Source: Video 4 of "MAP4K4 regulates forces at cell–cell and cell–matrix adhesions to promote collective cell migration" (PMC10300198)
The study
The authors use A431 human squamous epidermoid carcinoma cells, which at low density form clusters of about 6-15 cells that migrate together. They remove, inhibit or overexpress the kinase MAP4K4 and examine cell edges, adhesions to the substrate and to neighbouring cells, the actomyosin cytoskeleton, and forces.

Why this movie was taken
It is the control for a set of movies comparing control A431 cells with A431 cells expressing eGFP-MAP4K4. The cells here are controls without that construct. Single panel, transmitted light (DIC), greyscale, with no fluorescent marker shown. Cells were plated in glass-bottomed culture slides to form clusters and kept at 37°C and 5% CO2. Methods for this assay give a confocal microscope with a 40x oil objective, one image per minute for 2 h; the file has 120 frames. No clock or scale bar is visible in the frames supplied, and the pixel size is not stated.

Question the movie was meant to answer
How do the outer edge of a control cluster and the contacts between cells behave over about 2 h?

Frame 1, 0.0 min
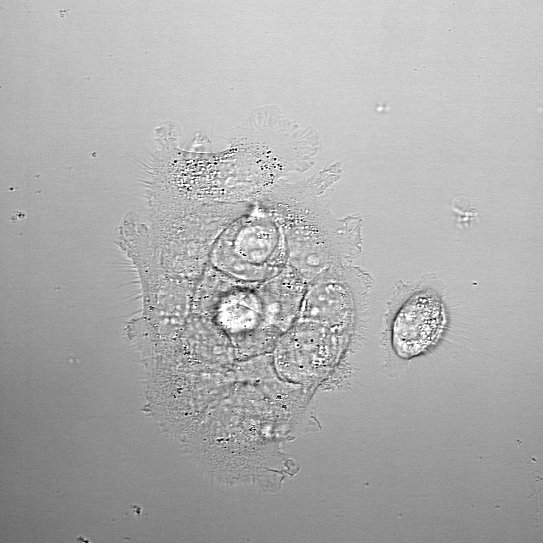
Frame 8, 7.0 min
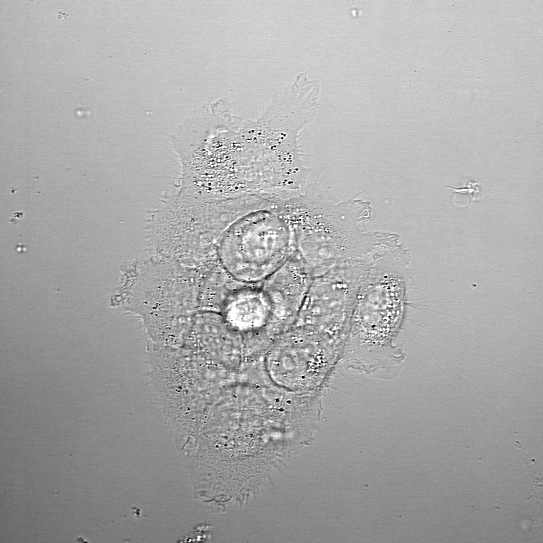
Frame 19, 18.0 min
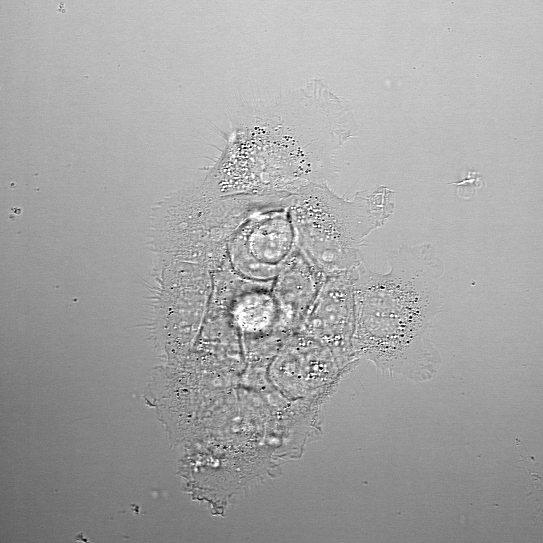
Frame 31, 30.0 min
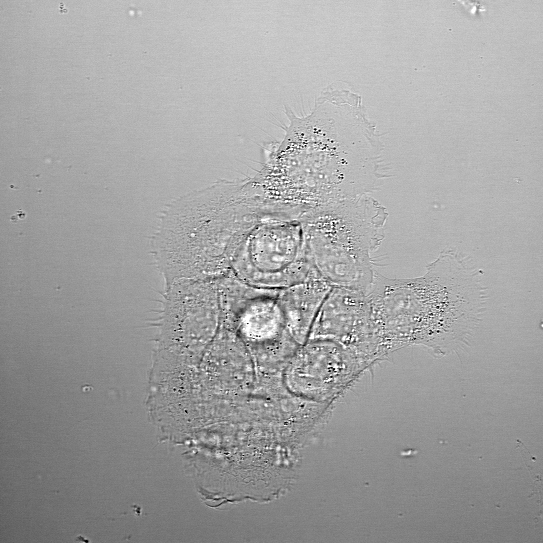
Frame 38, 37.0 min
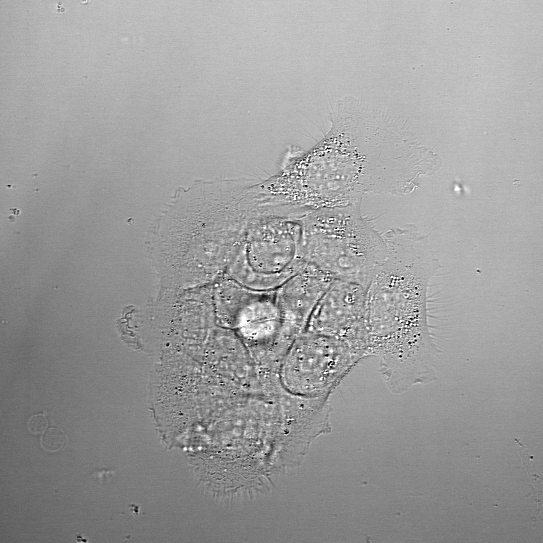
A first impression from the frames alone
A joining cell reverses its polarity within minutes of contact but keeps the contact. Seen: the lone cell's lamellipodium faces the cluster at 0 min and touches it at about 2 min. By 14-18 min a broad lamellipodium and the granules face outward, and the inner side is a straight, quiet border. By 23-24 min the cell is pulled out into an arm but stays attached. Established: in neural crest cells, N-cadherin contacts turn protrusion away from the contact, while E-cadherin contacts prevent this and hold cells together (papers cited in the notes). Inference: this cell shows both behaviours in sequence. Contact may suppress protrusion locally while the junction becomes able to bear load, so contact inhibition would recruit an outward-facing rim cell instead of dispersing the group. The arm and its later recoil could be a natural strength test of a new junction.

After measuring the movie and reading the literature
A joining cell turns outward but stays attached
In one control movie a lone cancer cell that touches a cluster first spreads sideways along it and about 10 minutes later crawls outward while still attached, but whether the touch causes the turn is untested, and one of three cells followed while isolated turned round just as fast.

No available test shows that contact causes this turn. The control condition offers one joining cell, and one of three cells followed while isolated, all in MAP4K4 cultures, reversed in about 10 min without touching a cluster.

What is seen is clear. A lone A431 cell crawls to the right flank of the control cluster, ruffling edge first and trailing retraction fibres. Lamellae touch at 1-2 min and bodies at 3-5 min; the cluster also reaches toward the cell. The inner side becomes a straight border whose position hardly moves (mean step 1.3-2.0 px in two of three bands; the third is noisy). By eye it does not ruffle, but my activity measure could not confirm this because cell-body texture swamps it. By 22-24 min the cell is an arm, and it is still attached at 119 min.

'Reverses its polarity' needs correction. At 4-7 min lamellae spread from the two ends of the contact while the far side is still a retracting rear (48 falling to 36 px). Outward protrusion begins at 10-12 min by two measures, and lobes meet across the far edge by 18-20 min. The cell flattens at the same time. Granules give no clear reversal. The outward state is intermittent: the outer edge withdraws at 37-45 min and at 119 min.

Three joiners in eGFP-MAP4K4 cultures all ended with lateral or outward fronts, but only two began facing the cluster and only one showed a two-ended stage. Two stayed attached and one detached after about 22 min.

The best account is ordinary contact-dependent redistribution of protrusion with attachment held; blocked geometry and spreading may be enough. Cause, junction strength and cadherin role are untested. The 'strength test' reading fails because shortening coincides with release of the outer edge and no load was measured.

The paper's caption reports that 'one isolated cell stably joins the cluster', and Fig 6b follows this same cell; I did not find its polarity described. The nearest work opened is on IAR-2 epithelial cells, whose ruffling stops along a new contact within 15-20 min with small lamellipodia left at its ends. Outward-pointing rim cells in cohesive neural crest clusters are also known. What remains is one timed example in a carcinoma cell.

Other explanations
1. Spontaneous turning that happened to follow contact, about 25%. For: 1 of 3 isolated cells followed reversed without touching the cluster (movie 6 cell B: -91 deg at frame 7 to +86 deg at frame 17, about 10 min; path reversed too). Against: the other two did not clearly reverse: movie 6 cell A stayed weakly polarised, mostly upward (index mostly 0.07-0.38, frames 1-17); movie 5's lone cell turned from 165 to about 110 deg at frames 52-54 and then held. All three are from MAP4K4 cultures, so no control turning rate exists.
2. Geometry alone: with one side blocked, surviving protrusion must be lateral or outward. DIC cannot separate this from signalling; included in the 60%.
3. Spreading of a rounded cell, about 10% as main cause, probably contributing (flattening frames 5-9). Against: the outward side lagged the lateral sides by about 5 min.
4. Contact repulsion ending in separation: rejected for the control cell (attached at frame 120); 1 of 4 joiners overall separated (movie 6, frames 62-64).
5. Drift, focus or splice artefact: under 5%.

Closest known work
NEAREST: PMC2779654 (passages opened). Colliding IAR-2 epithelial cells form a stable contact that expands laterally; lamellipodia persist 5-10 min, then contact paralysis by 15-20 min with small lamellipodia only at the contact edges. Same: local stop, edge lamellae, retained contact. Differs: wound-edge cells, and free-edge protrusion fell, whereas here a new outward front formed. Its transformed lines kept protruding at contact and free edges and had unstable contacts.
PMC4552721 (opened): migratory neural crest repolarise away before the junction breaks; E-cadherin premigratory cells stay together but protrude at the contact, and about 40% of their collisions still show contact inhibition.
PMC2913244 (opened): in neural crest clusters contact lowers Rac1 locally and raises it at the free edge, so outer cells point outward while grouped. This is already the rim-cell idea.
PMC4761371 (review, opened): contact, local inhibition, repolarisation, separation; first three steps match.
PMC7140442 (opened): contact paralysis in IAR-20 cells, lost after EGF.
Abstract only: PMC4398973, PMC5988567.
LEFT AS NEW: one timed A431 joining event, with protrusion moving by way of the contact ends to the far edge while attachment lasts about 115 min.

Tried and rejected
Granules as a polarity marker: two automatic measures disagreed. Edge extent on the contact side saturates into the cluster and was not used. Frame-difference activity at the inner border: confounded by body texture, did not show quiet. Isolated-cell turning: 1 reversal in 3 tracks of about 30, 16 and 12 min, all MAP4K4 cultures, too few for a rate. Fate by condition: 1 of 3 against 0 of 1 detached, no inference. Searches found no A431 collision study, which does not prove absence.

